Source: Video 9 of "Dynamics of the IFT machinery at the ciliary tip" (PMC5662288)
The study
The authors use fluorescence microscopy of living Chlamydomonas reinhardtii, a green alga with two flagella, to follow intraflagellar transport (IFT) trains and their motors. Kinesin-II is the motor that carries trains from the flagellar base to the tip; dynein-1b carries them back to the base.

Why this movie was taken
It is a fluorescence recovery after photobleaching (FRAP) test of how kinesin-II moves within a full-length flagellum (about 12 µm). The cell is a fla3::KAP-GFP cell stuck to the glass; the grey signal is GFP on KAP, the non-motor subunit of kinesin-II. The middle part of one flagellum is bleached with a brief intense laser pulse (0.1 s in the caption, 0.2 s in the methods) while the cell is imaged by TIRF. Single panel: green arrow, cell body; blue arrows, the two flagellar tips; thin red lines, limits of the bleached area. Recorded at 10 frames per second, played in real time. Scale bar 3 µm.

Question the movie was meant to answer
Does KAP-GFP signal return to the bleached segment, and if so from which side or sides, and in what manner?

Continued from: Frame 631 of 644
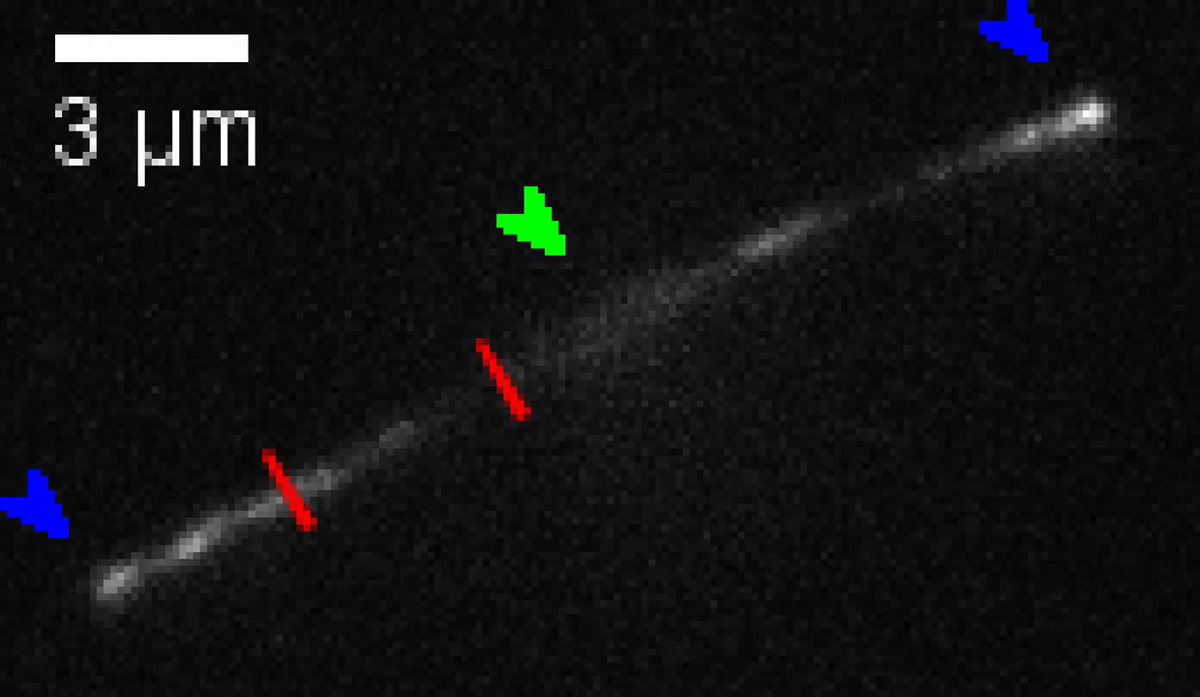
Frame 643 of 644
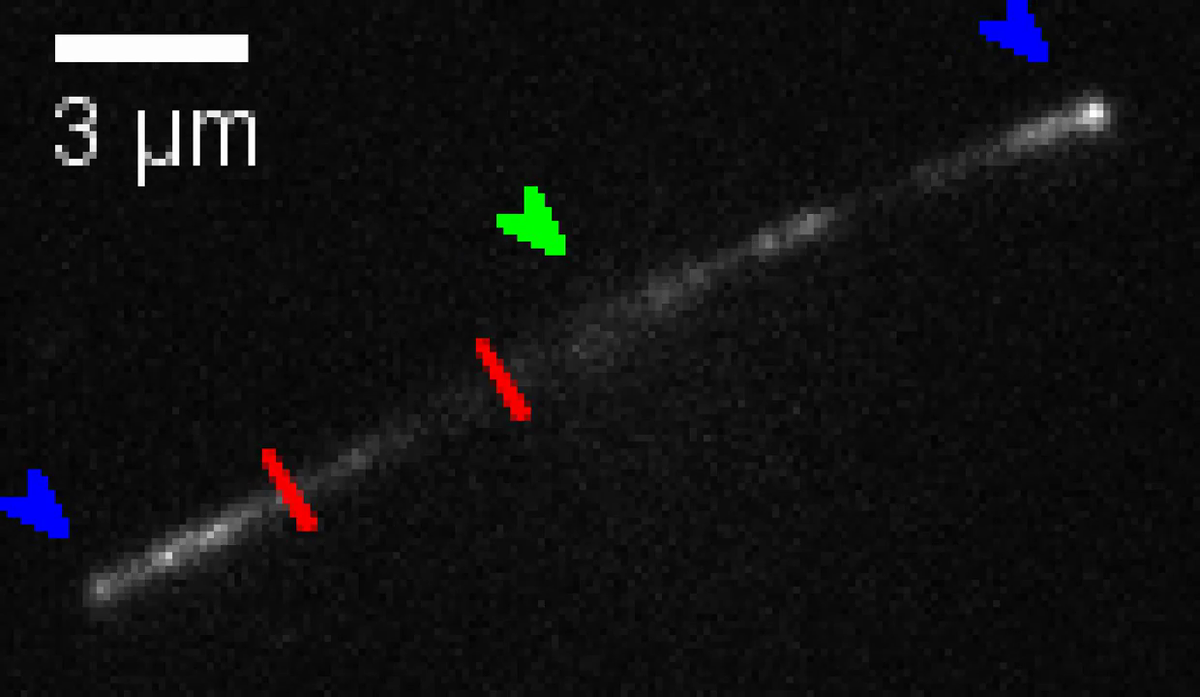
Kinesin-II is still refilling the bleached segment from the base as the recording ends, about 8 s after the second pulse. The train mid-segment advances about 0.8 µm in small, even steps toward the distal border, and the one ahead of it crosses the border into the distal shaft. There, a KAP-GFP patch gains roughly 0.6 µm toward the tip.

The marked tip pool loses its compact brightness with no resolved spot leaving it, which again fits motors letting go and diffusing baseward, though it could be a lull before these trains arrive. Behind the trains, a very weak signal reaches toward the proximal border, too faint to tell free motors from small trains. In the unbleached flagellum, motors collect in a compact tip pool while the patch nearest the cell body extends tipward.

KAP-GFP therefore visibly returns from the base as discrete trains, and the segment is back to about 80% of its original signal. Diffuse return from the tip is supported by the smooth haze that came in at the distal border after each pulse, but no single motor can be followed back here. Other work on this alga likewise found KAP-GFP mostly leaving trains at the tip, with retrograde KAP-GFP tracks faint and infrequent (PMC5451262).

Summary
Kinesin-II carries IFT trains from base to tip in both flagella at about 2 µm/s, and KAP-GFP collects in tip pools fed by successive trains. Each exposure is shown for three frames, so at 10 exposures per second the movie lasts about 21.5 s. Before bleaching (frames 1–105), trains cross the marked segment and merge into the tip pool. A pulse at 3.6 s (frame 109) leaves the segment nearly dark by frame 115, but transport continues. Faint labelled trains cross from the base by frame 187, clearer ones by frame 271, and the segment regains about half its original signal in 2–3 s, 80% in 4–5 s and 90% by frame 391. A second pulse at 13.1 s (frame 393) darkens it again by frame 403. It recovers to about 60% in 2–3 s and 80% by the end, 8 s later.

No clear spot travels from the tip back into the segment, so released kinesin-II probably returns by diffusion.

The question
KAP-GFP does return, almost to its starting level. Return from the base is clear: discrete trains enter at the proximal border and cross tipward after both pulses (115–187, 187–271, 271–391, 403–547).

Return from the tip side is weaker but visible. In the first second after each pulse, a smooth haze appears just inside the distal border and fades baseward over roughly half to one micrometre, before the first labelled train gets there (115–145, 403–430). Meanwhile the shaft outside the border brightens and the tip pool shrinks. Signal between trains later returns close to its pre-bleach level, highest toward the tip. In the segment, the kymograph has strong tipward tracks and no baseward ones above noise; the same kind of analysis shows much more baseward signal for dynein's D1bLIC than for KAP in the study's two-colour movie. One brief baseward shift on the distal shaft (about 415–430) is barely above noise. This fits free diffusion, as the study's other movies suggest, but very faint retrograde trains can't be excluded.

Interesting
1. The segment recovers to a similar level after both pulses although the distal stretch, from border to tip, holds only about half its original KAP-GFP by the end. Most refilling may therefore come from the base. Elsewhere, the basal-body pool of KAP-GFP recovered in under 4 s and was unaffected by repeated bleaching of its flagellum (PMC5451262). I am fairly sure of the recovery levels, less so of the cause. Bleaching the base or the tip alone would separate the two supplies.

2. In the unbleached flagellum, a patch near the cell body disperses and re-forms at one site. Trains appear there, move at only about 0.5–1.2 µm/s, then reach about 2 µm/s farther out; the marked flagellum shows a similar slow start. Trains could pause or load there, or the flagellum may simply slope down to the glass. I am unsure. Deeper illumination and a second IFT label would help.

3. Both tip pools change without matching arrivals. The unmarked tip falls to about 60% of its starting signal before the second pulse, then partly recovers, while the marked one ends near 40%, largely through the second pulse and the 2 s after it. Motors may wait at the tip and leave in bursts, but imaging light and lifting from the glass also matter, and the marked tip was at the display limit until the second pulse. Photoactivating KAP at the tip would measure release and show its route.

